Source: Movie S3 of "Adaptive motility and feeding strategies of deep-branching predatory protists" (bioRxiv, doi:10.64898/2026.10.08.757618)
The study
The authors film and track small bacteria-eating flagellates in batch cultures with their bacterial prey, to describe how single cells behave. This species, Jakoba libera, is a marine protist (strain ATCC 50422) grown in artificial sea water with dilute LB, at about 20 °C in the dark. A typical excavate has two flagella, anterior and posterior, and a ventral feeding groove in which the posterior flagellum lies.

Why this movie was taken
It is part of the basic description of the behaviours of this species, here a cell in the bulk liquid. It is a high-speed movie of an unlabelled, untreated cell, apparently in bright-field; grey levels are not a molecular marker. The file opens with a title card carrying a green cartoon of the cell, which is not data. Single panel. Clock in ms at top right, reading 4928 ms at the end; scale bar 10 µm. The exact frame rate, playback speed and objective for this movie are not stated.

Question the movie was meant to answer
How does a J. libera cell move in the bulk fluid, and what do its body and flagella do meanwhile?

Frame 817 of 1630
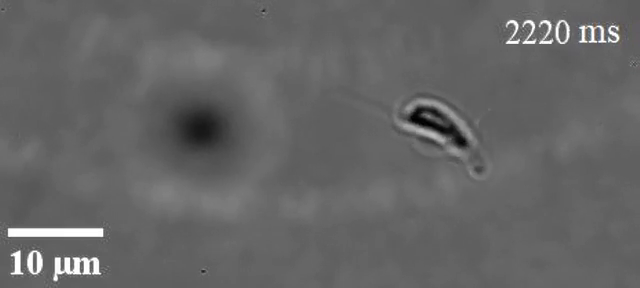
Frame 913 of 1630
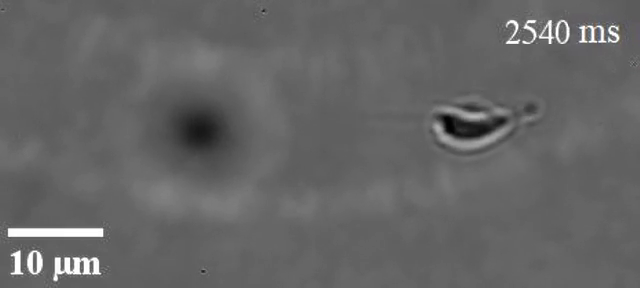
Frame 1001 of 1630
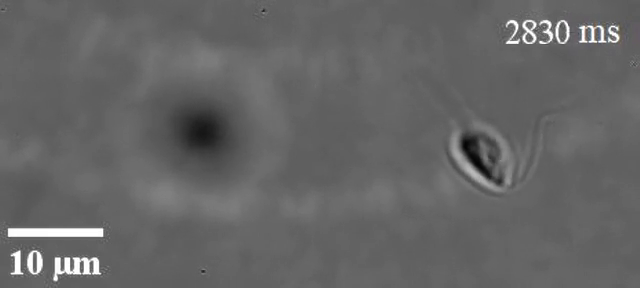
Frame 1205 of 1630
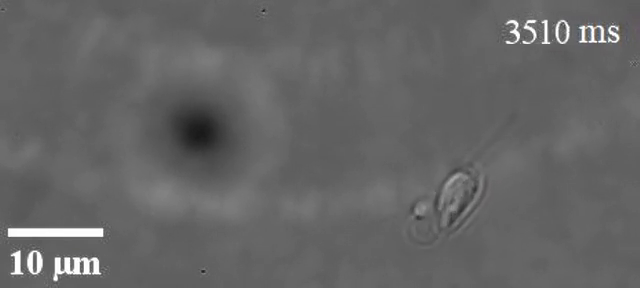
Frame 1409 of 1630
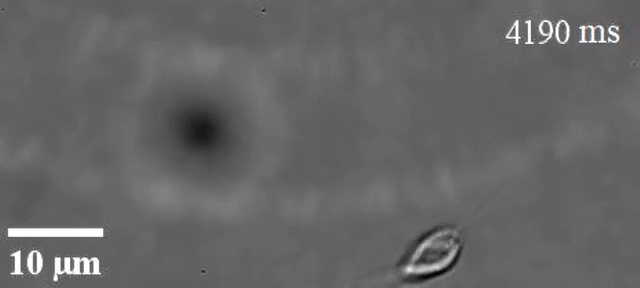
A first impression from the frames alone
Sharp turn during a spell of slow, asymmetric strokes, possibly active steering. Seen: reaches at about 2645, 2780, 2910 and 3020 ms are 110–130 ms apart, against 65–70 ms before. Between reaches the flagellum is held out on the groove side (frames 977, 1001). The heading turns strongly and net advance almost stops until strokes every 60–70 ms return. Established: without inertia, changing the timing of an asymmetric stroke changes thrust and torque at once. Inference: a one-oared swimmer can reorient by lengthening the time its flagellum is held aside, a run-and-turn mode made by one flagellum. Noise in the beat, contact with a surface or a prey cue are alternatives, and the trigger is not visible.

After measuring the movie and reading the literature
Slower, wider strokes accompany one sharp turn
In the one sharp turn filmed (1 of 1, one Jakoba libera cell), the front flagellum beat at about half its usual rate with wider sweeps to one side; the authors already say that brief beat changes turn the cell, so only the stroke-by-stroke measurements are added here, and cause is untested.

What could not be tested comes first. There is one sharp turn, in one cell (1 of 1), with no perturbation and no second fast-filmed J. libera turn in the three other movies opened. Whether the beat change causes the turn, whether it is steering, and what sets it off are inferences.

Jakoba libera swims with its anterior flagellum at about 15 Hz and rolls about 1.5 times a second; both are the authors' values. At 2.65 s this cell turns.

Seen: flagellar reaches at 2643, 2783, 2913 and 3023 ms are 110-140 ms apart, where 23 baseline intervals last 50-90 ms. The spectrum of flagellar angle falls from 14-17 Hz to 8 Hz, then returns to 14.6 Hz. Sweeps reach farther, averaging 54° to the cell's left. Mean heading goes from +6° to +124°, and net speed drops from 13.6 to 6-9 µm/s. The cell slows rather than stops, except near 3.2 s.

The rate of turning is not exceptional: ordinary helical wobble reaches 57° in 400 ms, against 69° here. What differs is that the swing is kept: 120° over a roll period, against at most 33°. Heading jumps during sweeps and is level or falls during the hold, so holding the flagellum aside is not the turning step. Three slow-beat sweeps give +34, +40 and +41°, about double the ordinary 16.5-21°.

Several measurements go against a simple story. The fourth sweep gives +14° and is undone. The largest step, +47°, falls next to the 80-ms beat. About 40° of the turn comes after the slow, one-sided strokes and partly out of plane. Return falls overlap ordinary ones. Sweeps may widen from 2470 ms, before the slowing. Pairs of 90- and 100-ms intervals elsewhere brought no comparable turn. The flagellum stays on one side for about 620 ms by eye, but that is only about six beats, close to the usual number, so roll need not be separately delayed. Contact out of focus is not excluded.

The paper already says that transient changes in the anterior beat pattern reorient the cell, citing this movie and Fig. 2f, and Fig. S3 plots the turn. The nearest opened paper, PMC9068220, shows Phytophthora zoospores turning by a few anterior strokes. What is left as new is a set of stroke measurements for one turn of one cell: the observation stands, it is chiefly the authors' own, and the mechanism remains untested.

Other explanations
(1) Ordinary helical wobble in projection. For: 400-ms swings reach 57°, close to the 69° of the turn. Against: over a roll period none exceeds 33°, and the new mean heading lasts >1 s. About 5%.
(2) Contact with a surface, debris or prey as trigger. For: focus and halo change around the turn, so the cell moves in depth. Against: no in-focus object near the flagellum at 2400-3100 ms, though that map is saturated where the cell and flagellum themselves pass; the authors call this bulk swimming far from surfaces. Transparent or out-of-plane contact is not excluded. About 15%.
(3) Random beat fluctuation rather than a regulated switch. For: n = 1; two successive 90-ms intervals (873-1053 ms) and two of 100 ms (4043-4243 ms, cell at the frame edge) gave no comparable turn. Against: three successive beats of 110-140 ms are outside the earlier range. About even with a regulated switch.
(4) Sweep width changes first and slowing is secondary. For: the flagellum already reaches about -50 to -65° from ~2470 ms at ordinary tempo in the angle map (variation 17.2° in 2200-2600 ms against 8.8-14.5° before). Not separated here. About 35%, compatible with the main reading.
(5) Turn before beat change. Heading starts to rise at 2643-2653 ms, within the first slow beat; order not resolved below ~10 ms. About 8%.
(6) Splice, timing or segmentation artefact. Clock, frame views and the authors' own track agree. Under 2%.

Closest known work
Nearest opened: PMC9068220 (turning section read). Phytophthora zoospores run, then turn when the anterior flagellum changes to a few power-and-recovery strokes that rotate the body while speed falls, then resume. Same: anterior flagellum turns the cell in a few strokes. Differs: there a sinusoidal wave becomes strokes and the posterior flagellum stops; J. libera already uses strokes and here slows and widens them (whether its posterior flagellum changes was not measured).
PMC13128348 (opened by search words): Neocolponema and Colponema reorient by the anterior flagellum while the posterior slows or pauses. Differs in which flagellum changes.
PMC12423646 and PMC6212452, opened by search words: no J. libera turn found in the passages returned.
PMC7616082, PMC7617974: abstracts in search results only. Suzuki-Tellier 2024 and Patterson 1990, cited by the source, were not opened.
LEFT AS NEW: only the numbers for one J. libera turn (period, sweep angle, heading step).

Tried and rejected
Holding the flagellum aside as the turning step: not supported, heading is level or falls in the hold. Smaller return per beat as the cause: withdrawn, slow-beat falls (-9, -15, -15, then -21) overlap ordinary ones. Separate roll delay: weakened by the count of about six beats per side. Right-left brightness as a roll measure: too affected by focus. Intervals after 3720 ms: flagellum partly out of the field, so kept out of the baseline, but two 100-ms body intervals there came without a comparable turn and are reported as against. Not run: roll-side-matched sweep angles, a null for speed in short windows.

